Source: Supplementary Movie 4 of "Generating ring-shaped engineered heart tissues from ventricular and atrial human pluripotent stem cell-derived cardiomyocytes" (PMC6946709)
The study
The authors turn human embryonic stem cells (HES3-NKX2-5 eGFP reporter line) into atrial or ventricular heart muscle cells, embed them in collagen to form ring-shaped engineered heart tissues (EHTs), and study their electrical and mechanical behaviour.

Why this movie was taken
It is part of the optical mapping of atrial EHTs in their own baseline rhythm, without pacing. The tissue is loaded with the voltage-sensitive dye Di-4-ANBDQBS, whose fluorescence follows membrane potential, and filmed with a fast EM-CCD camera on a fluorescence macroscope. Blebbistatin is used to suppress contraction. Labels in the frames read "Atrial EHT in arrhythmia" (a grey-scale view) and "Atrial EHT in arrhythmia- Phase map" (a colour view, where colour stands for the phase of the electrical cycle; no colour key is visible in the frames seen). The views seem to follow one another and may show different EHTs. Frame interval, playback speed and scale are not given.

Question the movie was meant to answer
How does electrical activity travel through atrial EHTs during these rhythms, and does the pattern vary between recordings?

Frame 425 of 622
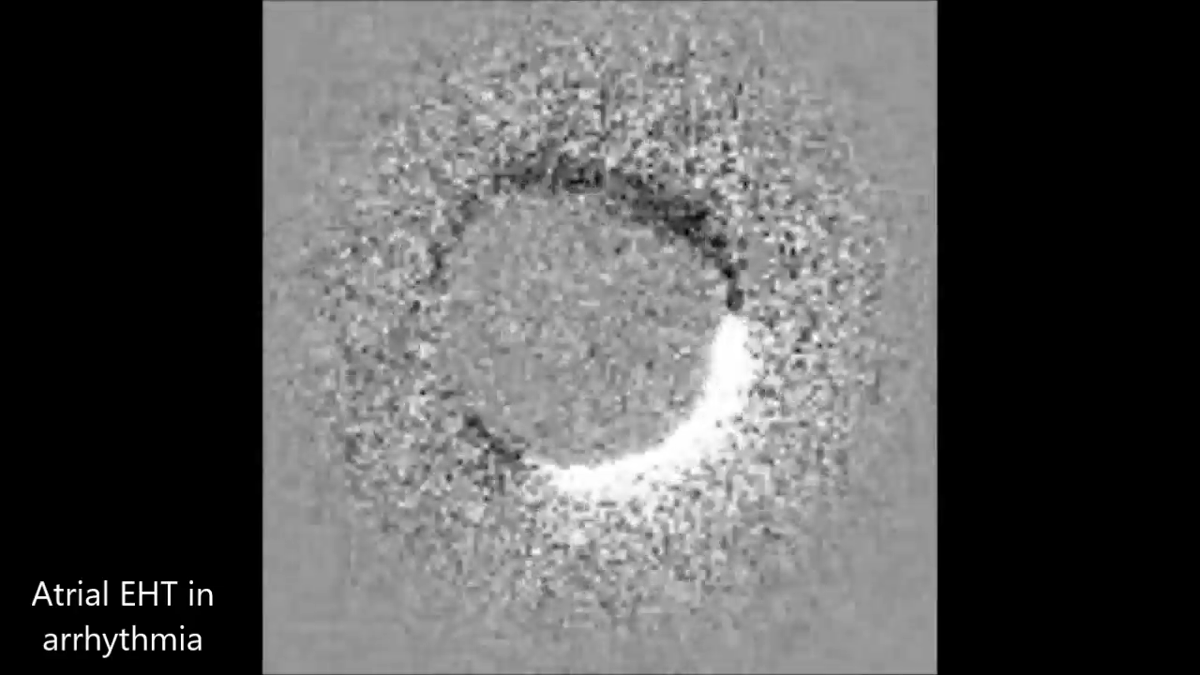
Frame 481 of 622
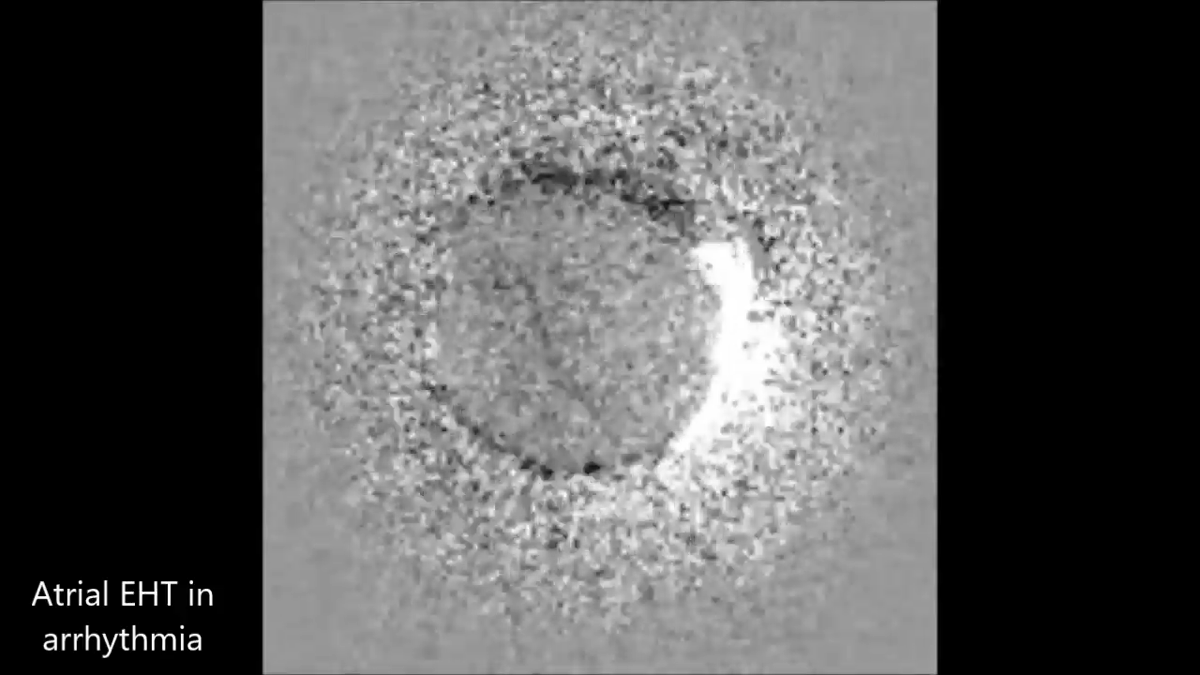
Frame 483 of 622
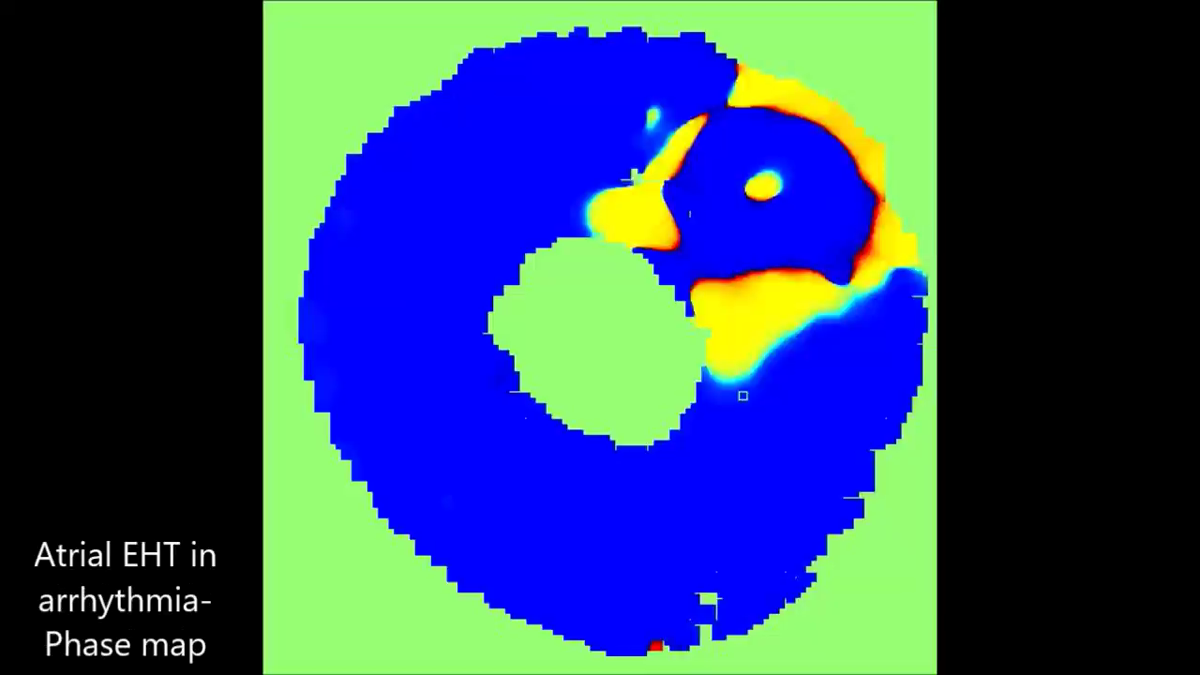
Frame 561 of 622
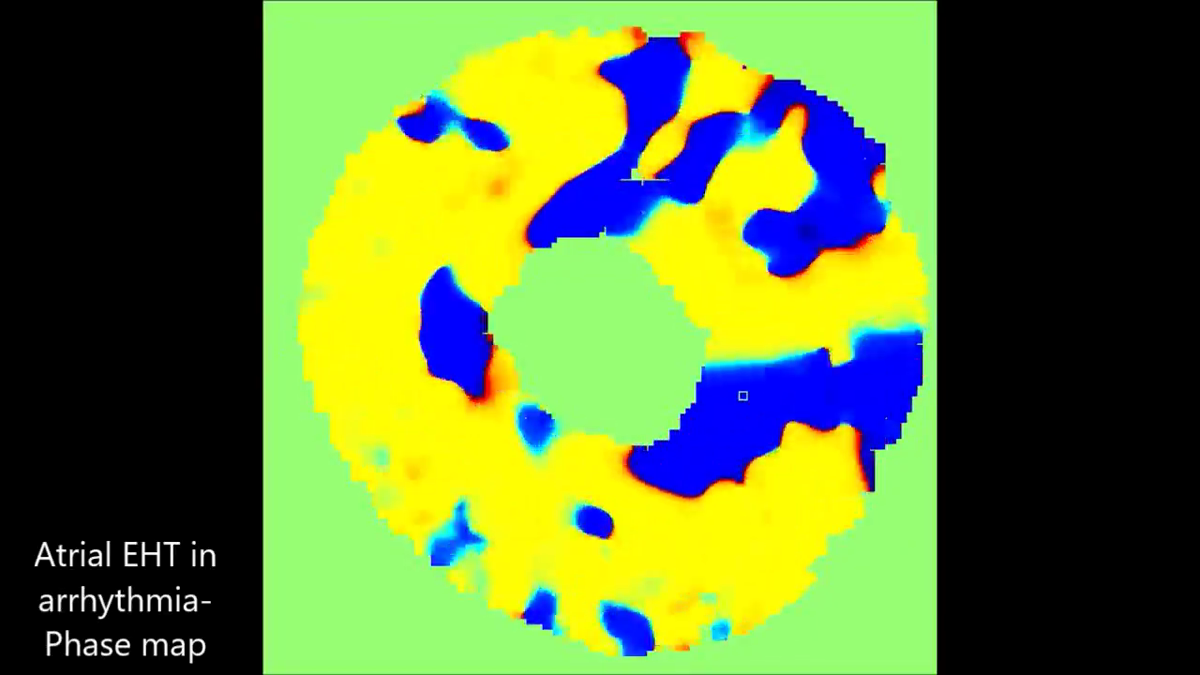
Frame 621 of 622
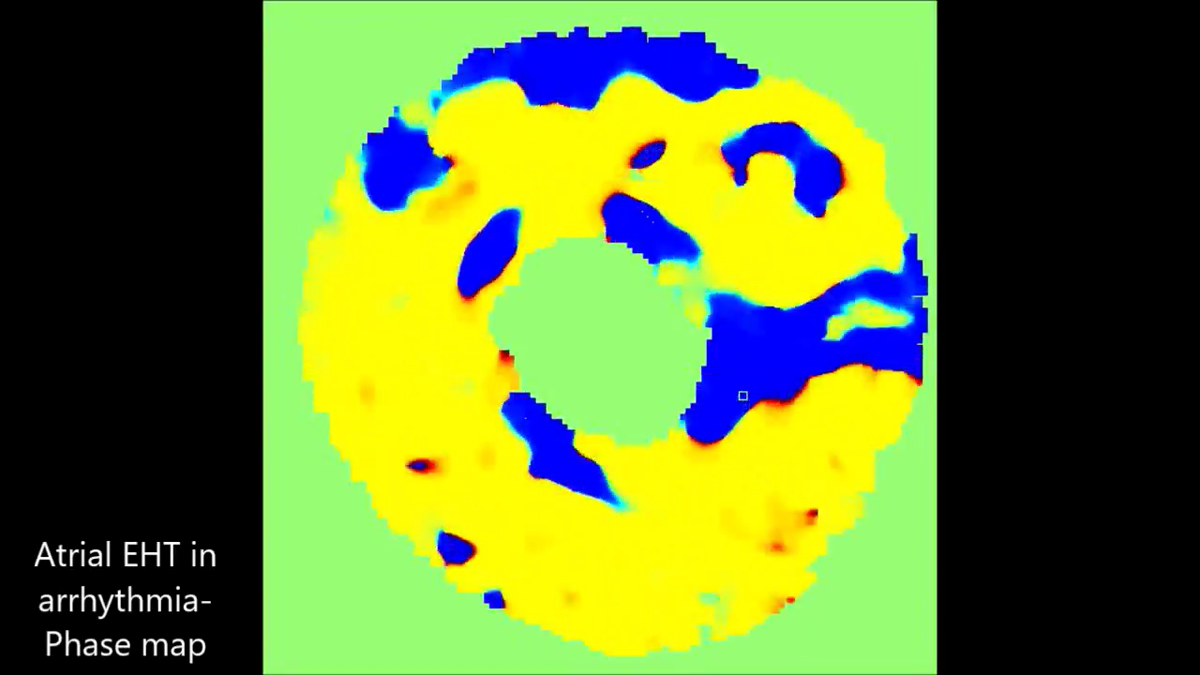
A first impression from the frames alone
A new wave can appear as an isolated spot inside the rotor's loop, suggesting intramural re-entry that breaks through at the surface. Seen: the core is not always a simple hook with a free end. At 483 a small detached spot sits in the island's centre inside an older, nearly closed band. At 514 and 550 a loop encloses the island. At 567 a small new-phase spot lies inside the loop next to a hook, nearer the island's lower side than the 483 spot. The earlier notes also describe clockwise hook rotation and a spot pinching off each cycle. Established: a purely two-dimensional rotor keeps an open wave end around a phase singularity, whereas a tilted or intramural scroll wave can alternate between spiral and closed-ring patterns at the surface. Inference: the circuit may run partly through the wall's depth. A focus with uneven conduction, or phase smoothing, could also give isolated spots.

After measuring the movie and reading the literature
Isolated spot is part of paired spiral waves
In one recording of a lab-grown ring of human atrial muscle, the spot that seemed to appear alone inside a rotating wave was a piece cut off a wave passing between two oppositely turning spirals, so a hidden circuit deep in the wall is not needed to explain it, though it is not ruled out.

What could not be tested comes first: raw voltage, the other face and depth are not in the movie, so an intramural route can be made unnecessary but not ruled out. And the paired cores described below are not present throughout.

The first reader saw new phase appear as an isolated spot inside a rotor's loop and inferred a wave breaking through from the wall. The spots and rings are there. In Fig. 4c's key, cyan edges are onset and red edges offset. At 503-509 the island holds a C with two curling tips; the tips meet and close a ring at 511-513; a tongue runs up through the middle at 515-523; its tail severs it, leaving the patch at 525.

The decisive question is whether any spot lights up away from earlier activity. In 0 of 69 sampled steps did that happen in the island. The same test found 13 cases elsewhere in the crop and all 178 planted spots. The 525 patch shares 2,821 of 3,426 pixels with the connected wave before it. The 483 patch is the first frame, so its birth is unknown. The 567 spot is a receding remnant.

What drives the pattern is less secure. Loops round two points wind in opposite senses in 24 of 26 sampled frames to 533, and this pair position stands out from 247 placements. But the pair holds in only 6 of 18 frames at 535-569, 1 of 15 at 571-599 and 4 of 11 after; smaller loops lower the first count to 14-15; and net winding round both is zero in only 14 of 26. Onset runs clockwise round the right core and counter-clockwise round the left in 2 of 4 cycle windows (0.87-0.98), while later windows (0.42-0.67) overlap controls (up to 0.64). A synthetic figure-eight gives two opposite cores and a focus none. I therefore call this figure-of-eight re-entry for 483-559 only, at about 82%; after that the decoded phase, which is almost two-valued, is too disordered to say. The mechanism is inferred from rendered colours in one EHT.

Figure-of-eight re-entry is a canonical pattern. The paper reports single or multiple spirals, prints a map resembling frame 533 and draws clockwise arrows only; its optical-mapping Methods and Supplementary Information say nothing of phase calculation or depth. What remains new is a modest one: in one unpaced human atrial EHT, the apparent spot is a piece pinched off between two opposed spirals. No phase map was found in the 3 other movies opened.

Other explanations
(a) Intramural or tilted scroll with breakthrough: the tissue is three-dimensional and one face is mapped; a U-shaped filament would also end in two opposite cores. Against: 0 of 69 steps with a parentless birth in the island. About 8% as a needed explanation; depth not excluded.
(b) Focus with uneven conduction: waves do leave the island outward. Against: opposite windings in 24/26 early frames, none for a synthetic focus. About 3%.
(c) Phase-processing artefact: decoded phase clusters near -0.75 and +0.25 pi, exactly pi apart, and the method of phase calculation is not given in the Methods read. Likely for small islands such as 567 and the 571-599 disorder; about 5% for the two ordered cycles.
(d) One rotor (right core) with a passive or transient left partner: the left core is the weaker one (8/18 frames at 535-569 against 12/18 for the right; onset 0.58 and 0.42 late). Disfavoured at 487-559, where left onset order is 0.87-0.93. About 2% there, but a live possibility after 559.

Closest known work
Nearest opened: PMC12672457, simulated figure-of-eight re-entry, two counter-rotating spirals, which it calls a canonical pattern with earlier experimental and clinical reports. Same topology; what is left as new is only seeing it in a human atrial EHT clip, unpaced. PMC5509676 (opened by keyword): hESC atrial sheets, induced rotors, cycle length 312 ms; same cell type, flat, no figure-eight in the passages read. PMC7047215 (opened by keyword): defines a breakthrough as a wave not related to others in its layer and cites intramural micro-re-entry in human atria; the 525 patch fails that definition. PMC7979785 (opened by keyword): authors' reply, multiple circuits, no such detail. Abstract only: PMC12665521, re-entries come in opposite pairs in simulated AF; PMC13705599, phase maps give false detections at block lines.

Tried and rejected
Cannot be run: singularity tracking in raw voltage, mapping of both faces, depth-resolved imaging. Came out mixed: a continuous pair through every cycle (only 24/26 then 6/18, 1/15, 4/11) and zero net winding round both cores (14/26, 12/18). So the refutation set by the first reader, one continuous singularity in raw data, was neither met nor tested. Rejected: single hook at 483-559 (two opposite onset orders); 567 as a new wave (all-tail edge, joined to older yellow). Near-core singularity counts alone proved too generous and were replaced by loop winding. Grey segments were not matched to this EHT. No time or length scale, so no speeds.

